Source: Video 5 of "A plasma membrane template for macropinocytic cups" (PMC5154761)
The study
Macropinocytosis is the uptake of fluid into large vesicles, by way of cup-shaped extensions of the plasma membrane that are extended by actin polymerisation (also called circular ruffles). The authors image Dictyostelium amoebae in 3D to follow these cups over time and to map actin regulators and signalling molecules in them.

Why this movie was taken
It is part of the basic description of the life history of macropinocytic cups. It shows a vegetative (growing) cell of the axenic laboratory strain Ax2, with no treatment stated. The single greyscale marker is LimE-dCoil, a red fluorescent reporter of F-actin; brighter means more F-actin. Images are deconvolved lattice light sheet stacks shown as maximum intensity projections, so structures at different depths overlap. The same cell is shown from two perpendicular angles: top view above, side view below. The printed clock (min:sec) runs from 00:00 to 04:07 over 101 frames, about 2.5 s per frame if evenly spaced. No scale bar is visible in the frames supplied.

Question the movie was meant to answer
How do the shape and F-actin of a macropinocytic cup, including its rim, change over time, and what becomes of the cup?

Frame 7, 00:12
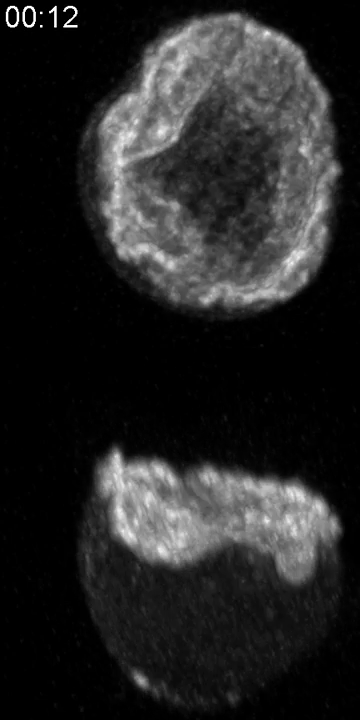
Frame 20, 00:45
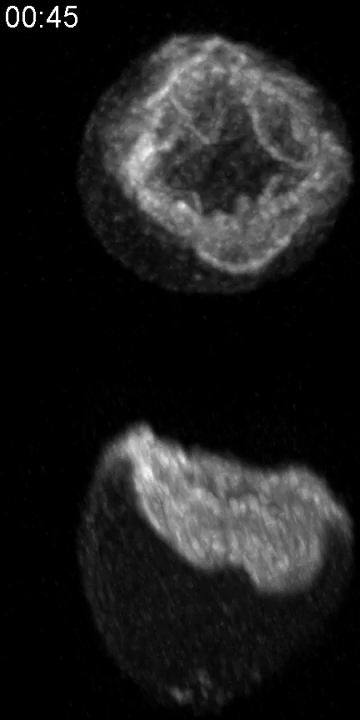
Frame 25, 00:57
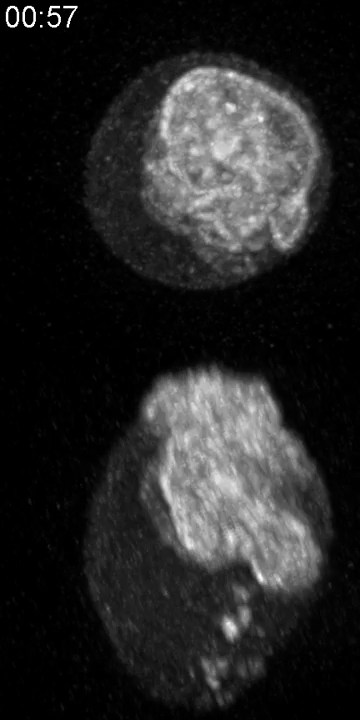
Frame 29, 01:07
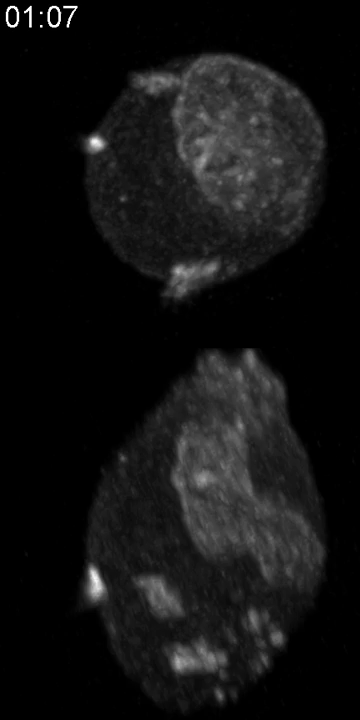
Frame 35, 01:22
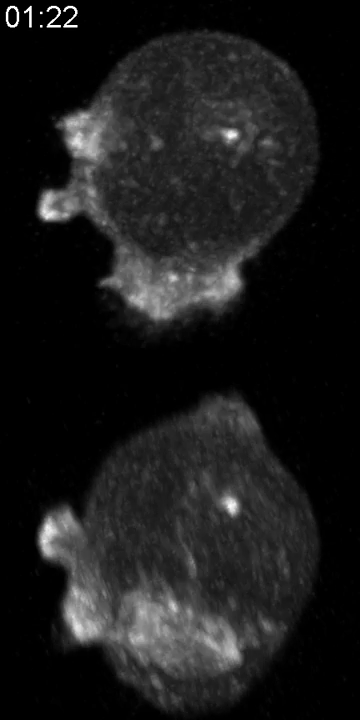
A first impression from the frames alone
One facet of the first cup's wall seems to lose F-actin before the rest, around the moment the mouth is covered. Seen: at 00:52 a bright line runs inside the wall, parallel to its outer margin, with moderately bright coat between them. At 00:57 and 01:00 that outer strip is a distinctly dimmer band lying outside a still bright wall, and the top view shows a matching dim fringe beside the coat. By 01:07 the whole coat is fading. Inference: coat loss may begin locally on one facet, possibly before or during sealing, and not everywhere at once. This qualifies Note 5, which described uniform fading. It would suggest that disassembly can be triggered by local lipid change or by loss of the active patch, without needing a completed seal. A fold of thinner coat, or a neck of ordinary cortex, could look the same.

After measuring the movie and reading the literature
Cup's outer actin fades before the vesicle's coat
In one filmed event, as an amoeba's large drinking cup closed, actin lying outside the forming vesicle seemed to fade faster than the actin coat on the vesicle itself.

The deciding tests, single planes from the raw stack and a membrane or PIP3 marker, cannot be run on this film, which is two projections of one F-actin marker. What follows rests on one closure in one cell, with no clean repeat in five other movies.

The first reader saw a dim strip outside a still bright wall as a large macropinocytic cup closed, and suggested that one facet loses F-actin early, perhaps before sealing.

The strip is there. Each frame is scaled to its own maximum, so I divided by cytoplasm in the same frame. In side-view rows 500-530 the outer margin stays at x = 144-153 over frames 22-27 while the bright wall's edge retreats from 151 to 185, and the band between dims from 2.96 to 1.57 over frames 24-27. Its excess falls about 0.41 per frame there and 0.28 in rows 470-500, against 0.11 and 0.00 for the interior. Fixed boxes show a larger gap, 0.44-0.79 outside against 0.08-0.16 on the retained oval, but part of that is movement.

"One facet" is too narrow: the left band, the lower lobe and the right shoulder all dim early, keeping 16-26% of their excess between frames 23 and 26 against 57-78% on the oval. Two measurements pull the other way. The right shoulder brightens before it dims, so shape change contributes, and the neck, which is also outside the vesicle, stays bright until frame 26.

The best reading, about 60%, is that actin on excluded wall, or on scaffold the membrane has left, goes faster than the vesicle's coat. The cause is untested, and that the boundary is the vesicle membrane is inferred. The main rival, about 25%, is a bright wall at another depth sliding off a thinner one.

Timing against sealing stays open. A hole is visible from above at frame 24 and covered at frame 25. The fixed box is already down at frame 24, but the edge-followed band shows no clear fall before it, so I do not keep loss before sealing. Figure 1F implies about 4 s per frame against the clock's 2.5.

The look-alike in Video 1 involves large movement. The source paper mentions only abrupt closure with inward collapse of the rim. Lutton et al. already report retained vesicle coats, fading residual PIP3 and delamination during sealing. What is left is a regional F-actin measurement in one event, and their figures, which I did not view, may already show it.

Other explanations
1. Delamination proper (about 30%, a sub-case inside the best explanation): membrane pulls inward and leaves scaffold that decays in place. For: fixed margin, widening band; Lutton et al. report delamination during sealing, including near the lip. Against: the inner boundary is itself bright in F-actin; no membrane marker. Untested.
2. Projection or motion (about 25%): a bright wall at another depth slides off a thinner sector, or the cup changes shape. For: strip and ridge partly lie at different top-view positions; fixed boxes exaggerate the loss; the right shoulder rises before it falls. Against: the top-view fringe read 6.8-4.3 at frames 20-23 and 1.1 by frame 27; the edge-followed band still falls faster than the interior.
3. Local lipid change on one facet before sealing, as first written (about 10%). For: fixed box already down at frame 24 with a hole visible. Against: several sectors dim; the edge-followed band shows no clear fall before frame 24; no lipid channel.
4. Bleaching, saturation or display scaling (about 3%): within-frame ratios argue against it.
5. Neck of ordinary cortex (about 2%): the neck is bright and fades late.

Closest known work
Nearest: PMC7614961, Lutton et al. 2023 (opened by keyword passages; figures and videos not viewed). Same: Ax2, lattice light sheet; vesicles keep then lose an F-actin coat; residual PIP3 in the plasma membrane fades after lip closure; membrane delaminates from the actin scaffold during sealing. Left as new: a measured faster loss of F-actin outside the retained oval than on it, in one event. Its figures and videos may already show this.
PMC7616836 (opened by passages): review; vesicles retain F-actin and PIP3 for some seconds.
PMC8355319 (opened by passages): macrophage sealing; nothing on regional actin loss in the passages read.
PMC10806400, PMC8590015, PMC2851664: abstracts only.

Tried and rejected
- One facet only: rejected, right shoulder and lower lobe also dim early.
- Loss before the mouth is covered: not kept; the fixed box suggests it, edge-following does not.
- Last-bright-frame map: periphery first, but it mixes motion with dimming.
- Edge following at frames 22-23: band 7-9 px, mostly blur.
- Video 1 as a clean repeat: rejected for movement.
- Video 4 to test Ras: sampled frames show a regressing cup.
- Single-plane and membrane tests: cannot be run on two projections of one marker.

